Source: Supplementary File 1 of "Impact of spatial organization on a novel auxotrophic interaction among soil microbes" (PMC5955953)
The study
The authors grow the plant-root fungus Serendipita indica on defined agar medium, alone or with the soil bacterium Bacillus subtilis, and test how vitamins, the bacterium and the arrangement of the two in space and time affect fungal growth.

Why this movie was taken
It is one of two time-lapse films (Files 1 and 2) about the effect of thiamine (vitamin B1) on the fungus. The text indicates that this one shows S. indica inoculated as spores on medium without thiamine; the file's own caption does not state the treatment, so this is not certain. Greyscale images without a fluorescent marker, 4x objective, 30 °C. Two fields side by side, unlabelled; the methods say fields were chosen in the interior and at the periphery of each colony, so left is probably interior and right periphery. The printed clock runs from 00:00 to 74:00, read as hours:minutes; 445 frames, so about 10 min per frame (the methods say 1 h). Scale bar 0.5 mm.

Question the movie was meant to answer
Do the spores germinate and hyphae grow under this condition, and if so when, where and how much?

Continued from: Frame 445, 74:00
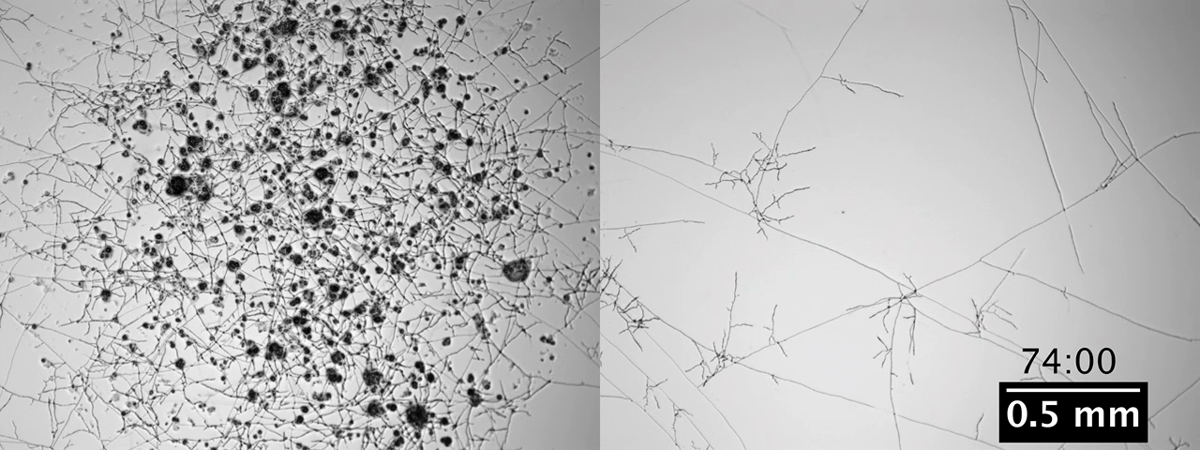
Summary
*Serendipita indica* grows by tip extension, with vesicles carrying wall material to each apex and subapical branches turning a few explorers into a mesh. Hyphae were already present among the spores at 00:00. Leading hyphae crossed bare agar at about 90 to 135 µm per hour until at least 13:50. Branches appeared behind the leaders from about 06:20, and by 20:20 some had become tufts and others fast new explorers. Hyphae that met mostly crossed and grew on. The spore-field mesh thickened steadily to about 15 h, at little more than half that rate to 20 h, then barely, while outer shoots kept advancing.

Growth then failed tip by tip. Some tips stalled by about 25 h and the fastest outer shoot stopped abruptly near 29:40, yet it restarted at 36:10, and its side branch restarted by 42:50; both left the view. The last tip still in view nearly stopped by 43 h and only crept afterwards. From 46:20 to 74:00 the network gained almost nothing, and about 8% of the peripheral hyphal length lost most of its contrast, probably as compartments emptied. The fungus probably spent an internal reserve. Thiamine carried over in the inoculum is a good candidate, since *S. indica* cannot make it (PMC11440039).

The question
The movie answers this partly. Hyphae do grow, in both fields: 00:00 to 09:10 shows extension and early branching, and 09:10 to 20:20 shows the peripheral network expanding. Growth is limited, however: the periphery gains only a sparse network by about 40 h and then stops. The companion film, probably the thiamine-supplied case, starts with a similar inoculum and has a similar peripheral length at 15:00, but about four times as much at 37:00 and roughly eight times at 55:40, with many new spore-like bodies by 74:00. This makes general medium depletion or drying unlikely causes of the arrest and supports thiamine limitation. It is not proof: the treatments are inferred, each film shows one colony, and thiamine is not added back. Germination is not resolved, because hyphae preceded filming and crowding hides whether new ones are germ tubes or branches; most spore bodies show no traceable outgrowth.

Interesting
First, tips stopped at different times on the same agar, and at least two restarted after hours. In the long side branch the terminal stretch paled after the stop, darkened again, and only then sent out a new tip. Returning cytoplasm may allow restart, perhaps through septa that open and close, as they can in another basidiomycete (PMC2695808). I am confident of the sequence in this one branch, less of its cause. A cytoplasmic marker with local thiamine addition to a stalled tip would test it.

Second, the fastest shoot began branching about 0.1 mm behind its apex while still extending, by 27:50, but the branches grew into a tuft mainly after about 31:00, once the apex stood still. A stalled apex may redirect wall material to existing and new sites. This is one clear case, so my confidence is moderate. Labelling vesicles, or stopping single tips by laser, would test it.

Third, the spore field slowed by about 20 h while outer shoots advanced, whereas the companion film's spore field kept filling. Old compartments may be the first to lack thiamine, or may export their share to the front; I cannot choose between these. Cutting hyphae between the spore field and the front, and tracking a labelled vitamin, would test export.

